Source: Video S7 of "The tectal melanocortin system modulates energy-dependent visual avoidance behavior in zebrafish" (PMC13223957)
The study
The authors work with larval zebrafish and ask whether the melanocortin system, a hypothalamic signalling system linked to hunger and satiety, influences how larvae handle small visual objects. They compare fed and starved larvae and interfere with the melanocortin receptor Mc4r by drugs or genetically.

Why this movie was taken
It is an example from the behavioural assays with living organisms instead of dots on a screen. A single freely swimming larva, 7 days post-fertilization (about 3.5-4 mm long), is in a shallow round chamber (20 mm across, 2.5 mm deep) with live paramecia, lit from below by a ring light and filmed at 35 frames per second; playback is slowed by 50%. Single panel, no fluorescent marker, no printed clock or scale bar. Feeding state and genotype of this larva are not stated.

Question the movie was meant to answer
How, if at all, does the larva's swimming change when a small free-swimming organism is near it?

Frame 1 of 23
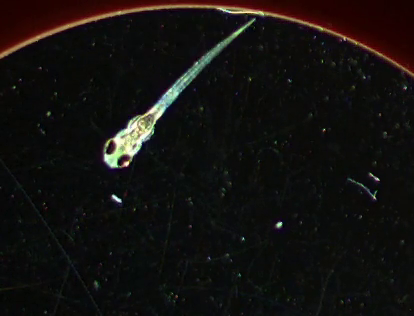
The larva is between swim bouts, with its tail nearly straight and the tail tip close to the wall; one frame cannot tell rest from the last of a glide. At 7 days zebrafish move in short tail-beat bouts separated by glides or pauses, and each pause lets the visual system sample a steadier scene. The swim bladder and gut lie in the trunk behind two large pigmented eyes.

The nearest bright rod is probably a paramecium, a ciliate about 0.2 mm long. It lies roughly half a millimetre from the snout and, seen from between the eyes, about 45° to the larva's left, well within its visual field. A few other possible ciliates are farther away.

In other work, retinal ganglion cells report such small objects to the pretectum and tectum, which recruit hindbrain circuits for orienting turns and approach; large or looming objects tend to evoke avoidance instead. Hunger shifts this choice. Hypothalamic melanocortin signalling is a candidate: POMC-derived peptides activate Mc4r and AgRP opposes it. The movie tests the behavioural output, not the receptor itself.

The eyes' long axes tilt inward by only about 30° in all. Larvae that start a hunt in other work raise this to about 45° [PMC4386024], so the larva does not look like one already hunting. A turn toward the object, a turn away or no response are all still possible.

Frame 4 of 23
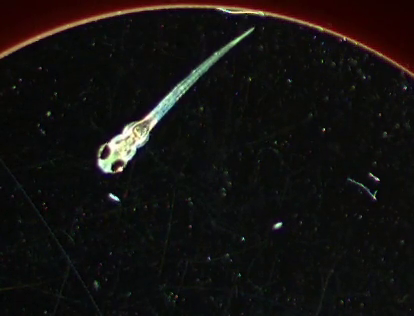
The larva is coasting forward and slowing at the end of a swim bout. It advances about 0.15 mm, with smaller steps in each successive frame. No vigorous tail beat appears: the tail keeps a shallow bend toward the larva's left that relaxes by a few degrees, while the whole body yaws 1-2° to the right. Water drag is probably braking the body while the axial muscle relaxes, though a weak final stroke is possible.

The glide brings the snout slightly nearer the rod, which stays about 45-50° to the larva's left as seen from between the eyes, and the head shows no clear turn toward or away. The eye angles do not change either, so neither a hunting nor an avoidance response has appeared.

The rod shifts a little along its own long axis, and the more distant bright body also moves and changes outline, supporting live ciliates propelled by beating cilia. The thin filament and the speck beside it stay put, so they are probably debris.

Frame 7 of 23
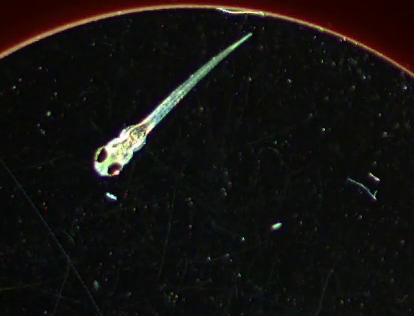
The larva is nearing the end of its glide: it moves less than 0.1 mm, mostly along its body axis, and the step gets smaller with each frame. The shallow tail bend does not deepen and no tail-beat wave runs down the body; a passive yaw of about 1° to the right merely carries the tail tip a little leftward. Drag is probably still spending the earlier bout's momentum.

The gap between snout and rod narrows to about 0.4 mm. The rod also moves steadily along its long axis, by about 0.06 mm, as expected of a paramecium driven by its cilia. It now lies just over 50° to the left, seen from between the eyes, and may span some 25° from the left eye, ignoring depth. Size alone does not settle the response. Hunting larvae strike at paramecia from 0.3-0.7 mm, when the prey spans 20-40°, but with it in front of both eyes [PMC7550190]; with unconverged eyes, isolated moving targets of only about 8° can evoke avoidance [PMC3650304].

The eyes and heading show no clear change. The larva may still be processing the object, or ignoring it.

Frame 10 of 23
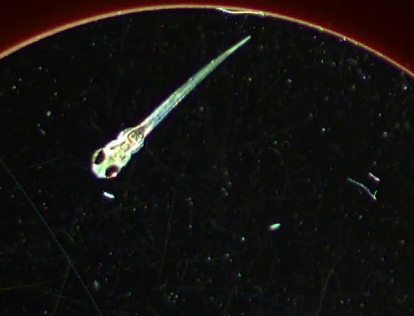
The larva has nearly come to rest: it creeps forward only about 0.05 mm, in steps that shrink smoothly to about 0.02 mm per frame. No tail-beat wave appears and the tail keeps its shallow bend to the left. Drag has probably used up most of the last bout's momentum while the spinal swimming circuits stay quiet. In other work, larvae make many visual decisions in such pauses, when self-generated image motion is low.

The probable paramecium now moves at least as fast as the larva. It swims about 0.05 mm along its long axis, on a course that would carry it across the front of the larva's head. The gap to the snout shrinks to roughly 0.35 mm, but because the larva still creeps forward the ciliate stays just over 50° to the left, seen from between the eyes. It therefore grows in the left eye's view, perhaps to more than 25°, without sweeping far across the retina.

The eyes do not rotate and the head does not turn. The ciliate's approach has evoked no visible response yet; unseen processing and no interest look alike here.

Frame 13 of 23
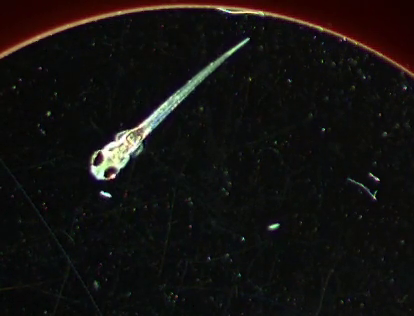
The larva has just opened both pectoral fins. They lie folded against the trunk until the last step, then a thin, translucent flap stands out on each side behind the head, more clearly on the left. This is the first visible motor act since the glide began. It came within about 30 ms, which suggests fin abductor muscles driven by motor neurons rather than passive drift.

The axial muscles remain quiet: the body creeps forward only about 0.04 mm, and no clear tail wave, head turn or eye rotation appears. Paired fin spreading in fish can brake the body, steady it, begin a slow manoeuvre or push it backward. With so little speed left to lose, preparation for a new movement is plausible, but one frame cannot choose among these.

The probable paramecium meanwhile swims on across the front-left, closing to roughly 0.3 mm from the snout. That timing fits a visual trigger without proving one.

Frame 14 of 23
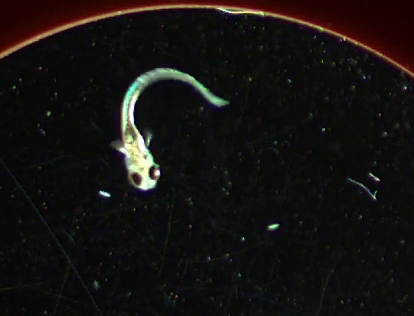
The larva has thrown itself into a powerful leftward bend, the first strong axial movement of the movie. Within one frame (about 30 ms) the trunk and tail curl into a broad C, open toward the left, and the head swings about 65-70° left while the body pivots almost in place. Left axial muscle has probably contracted almost together along the body while crossed spinal inhibition silences the right side.

Both pectoral fins now stand well out from the trunk, so their earlier opening looks like the lead-in to this manoeuvre rather than simple braking. In other work the fins move first and open together in long-latency C-bends but stay folded in the fastest escapes [PMC3281131], which argues against an all-out escape.

The probable paramecium swims on unchanged. The pivot carries the larva's head about 0.8 mm sideways past it, so the ciliate now lies on the larva's right and the snout gap widens from about 0.3 to 0.75 mm. The turn began toward the ciliate's side, yet its outcome so far is separation. The eyes do not converge; both rotate about 10° to the right within the head, opposite to the turn. That fits a compensatory reflex, or the outward swing of the far eye reported in avoidance swims [PMC3650304]. Avoidance is the likelier reading, though a spontaneous large turn remains possible.

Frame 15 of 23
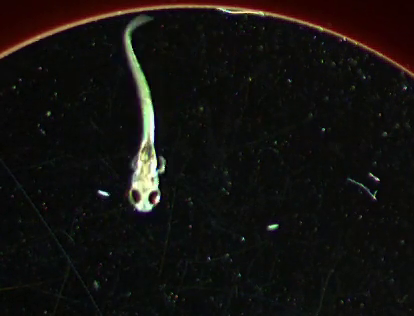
The larva has turned the C-bend into forward propulsion. Over about 30 ms the curl unrolls into an S: the front and middle of the trunk now curve slightly toward the larva's right, while only the tail end still hooks left. Axial muscle on the right has probably taken over from the front as the left-side contraction passes tailward, with crossed spinal inhibition alternating the sides. Whole tail beats could fit between frames, so the exact sequence is uncertain.

The head advances about 0.4 mm and swings back some 20-25° to the right, leaving a net left turn of roughly 45°. The fins no longer act together: the right one folds back against the trunk while the left still stands out, on the side opposite the new rightward curve of the trunk.

The ciliate barely moves and now lies abeam of the right eye, with the snout still about 0.75 mm away. The larva is driving past it rather than aiming at it, without clear new eye convergence. That strengthens avoidance over prey capture, although a spontaneous turn could look the same.

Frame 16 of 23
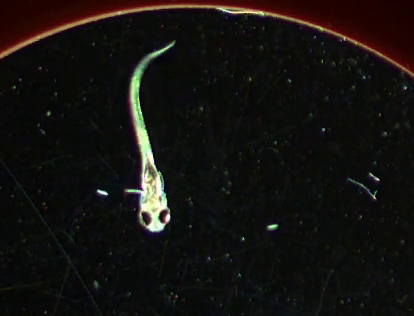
The larva keeps swimming forward and its pectoral fins have swapped roles: the right fin now stands out at right angles to the trunk, seen nearly edge-on, while the left, open about 30 ms ago, lies folded against the body. The rear half of the tail curves broadly left, so the open fin is the one opposite the tail bend. That is the pattern described for slow swimming and for the slow phase after a startle, whereas fins stay tucked during fast escape swimming [PMC3281131]. It fits a moderate bout, although the extended fin could also be steering or damping body roll.

The head advances another 0.4 mm and swings about 10° back to the left. Left-right alternation of axial muscle probably continues, with beats hidden between frames.

The nearly stationary ciliate falls behind the right eye, now about 1.2 mm from the snout. The larva neither turns back nor clearly converges its eyes. Prey capture looks still less likely; a measured avoidance bout fits, but spontaneous swimming is not excluded.

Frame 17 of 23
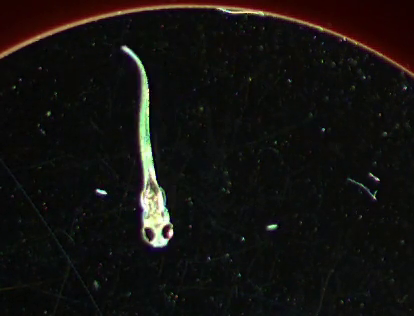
The larva is still swimming forward, with the tail beat now on the opposite side. The rear quarter of the tail hooks to the larva's right, where it curved left about 30 ms ago, and its tip has swept almost 1 mm across. Axial muscle probably keeps contracting alternately left and right under spinal control, though whole beats may fall between frames. The front trunk is nearly straight, so the bending is now mostly at the rear, as in forward swimming rather than turning.

The right pectoral fin folds back against the body, cutting drag. The left fin does not open again with this rightward beat, so the swap from left to right fin was seen only once. The fins may stop before the tail does, or a brief opening may fall between frames.

The head advances about 0.3 mm, a little less than before, with its heading almost steady. The ciliate barely moves and drops farther behind, about 1.4 mm from the snout. The larva makes no corrective turn or clear eye convergence, which still fits avoidance, or spontaneous swimming.

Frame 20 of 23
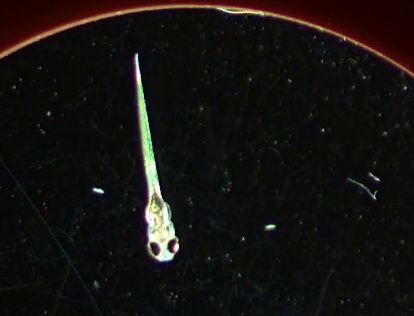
The larva has ended the bout and gone back to coasting. Its tail straightens within one frame (about 30 ms) and then stays straight, with no new bending wave. The head advances only about 0.25 mm in all, in shrinking steps of roughly 0.13, 0.08 and 0.05 mm. The spinal swimming circuits have probably fallen silent, leaving axial muscle relaxed while water drag stops the small body. Both pectoral fins stay folded, so the larva does not appear to use them as brakes.

From first bend to straight tail took some 100-150 ms, a brief bout rather than sustained flight. The ciliate, swimming about 0.07 mm away along its long axis, is now roughly 1.7 mm from the snout, behind the larva's right side. Most of this separation comes from the larva.

The larva does not turn back or clearly converge its eyes, and it ignores another probable ciliate about 2 mm to its left. One turn and a short swim away fit mild avoidance, but a single bout cannot exclude spontaneous swimming.

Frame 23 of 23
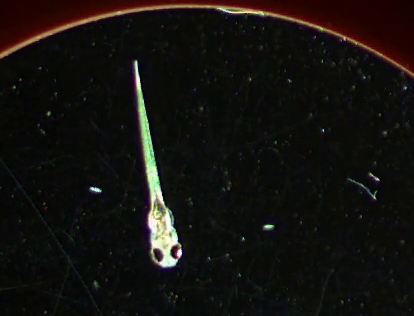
The larva is coasting almost to a stop, completing the cycle of pause, turn, short swim and new pause. It advances only about 0.1 mm, in steps of 0.03-0.05 mm, with its tail straight, fins folded and heading steady. The spinal swimming circuits and axial muscles are probably quiet while drag removes the remaining momentum.

The original ciliate swims slowly on and is now about 1.9 mm from the snout, behind the larva's right side. Seen obliquely from the right eye it probably spans only about 5°, near the rear edge of that eye's field, against perhaps 30° from the left eye just before the turn. The other ciliate, to the left, drifts slightly nearer, but the larva neither turns toward it nor converges its eyes.

Overall, the larva let a ciliate come within about 0.3 mm, turned sharply and swam away, with its eyes never converging. This best fits mild avoidance of a close object, not hunting. One event cannot exclude a spontaneous bout, and with feeding state and genotype unknown, it cannot reveal any role for Mc4r.

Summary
The larva samples the scene during pauses between short bouts of axial muscle activity. From 0 to 0.34 s (frames 1–13, about 29 ms each if every camera frame was kept), it coasts to near rest. A probable paramecium, driven by its cilia, swims across its front-left, and the gap closes from about 0.5 to 0.3 mm. At 0.34 s both pectoral fins open. By 0.37 s (frame 14) left axial muscle has probably contracted almost together, bending the body into a broad C; the body pivots nearly in place and the head swings past the ciliate. Alternating right and left bends then drive the larva forward, with first the left and then the right fin open, until about 0.46 s (frame 17), when both are folded. By about 0.49 s (frame 18) the tail is straight, and the larva coasts nearly to a stop by 0.63 s (frame 23), about 1.9 mm from the ciliate. Distances assume a larva about 4 mm long; if the visible wall is that of the 20 mm chamber, they would be about a third larger. In other work, retinal and tectal signals select hindbrain circuits for approach or avoidance, and Mc4r signalling may bias that choice. None of this neural activity is visible here.

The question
Partly answered. With a ciliate close by, the larva ended its pause with one sharp turn and a short swim, leaving the ciliate behind (frames 13–17; quiet again by 20–23). Hunting is unlikely: the angle between the eyes' long axes stays at about 30–38°, whereas a larva hunting a similar ciliate in another clip of this study goes from about 20–25° to 45–65° by the first frames after its first turn. No J-turn, pursuit or strike is seen either, so mild avoidance fits best. One counterpoint is that the turn was toward the ciliate's side, and its net size, about 60°, is close to the ciliate's bearing beforehand (just over 50° from between the eyes, about 80° from the snout tip). A misplaced orienting turn or a spontaneous bout therefore remains possible. One event, with no control period and unknown feeding state and genotype, shows neither causation nor any role for Mc4r.

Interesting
1. The larva turns toward the ciliate's side yet ends up past it, moving it from left to right visual field, while both eyes rotate about 10° to the right in the head. This could be avoidance with a poorly controlled direction and a compensatory eye movement, or a failed orienting turn; in avoidance swims elsewhere the eye opposite the object swings outward [PMC3650304], as the right eye does here. Confidence: high for the geometry, moderate for the eye rotation, low for the cause. Test: relate turn angle and each eye's angle to object bearing and size over many bouts, with object-free controls.

2. Both pectoral fins open about 30 ms before the bend is seen, then the right folds while the left stays out, and they swap once before both fold. Fins open first in long-latency C-bends but not in the fastest escapes, and alternate in slow swimming [PMC3281131]. They also open in hunting turns, so they do not separate avoidance from orienting. They may steady the body or reveal early motor preparation. Confidence: high for the order, low for the function. Test: film at 500 frames per second or more, and compare turns after fin removal.

3. The ciliate keeps a nearly steady 0.6–0.7 mm/s while the head sweeps past, without visible reversal or displacement. It may lie at another depth, so the real gap may be larger, or the flow reaching it may be weak. Confidence: moderate for the motion, low for the explanation. Test: add a side camera and tracer particles.

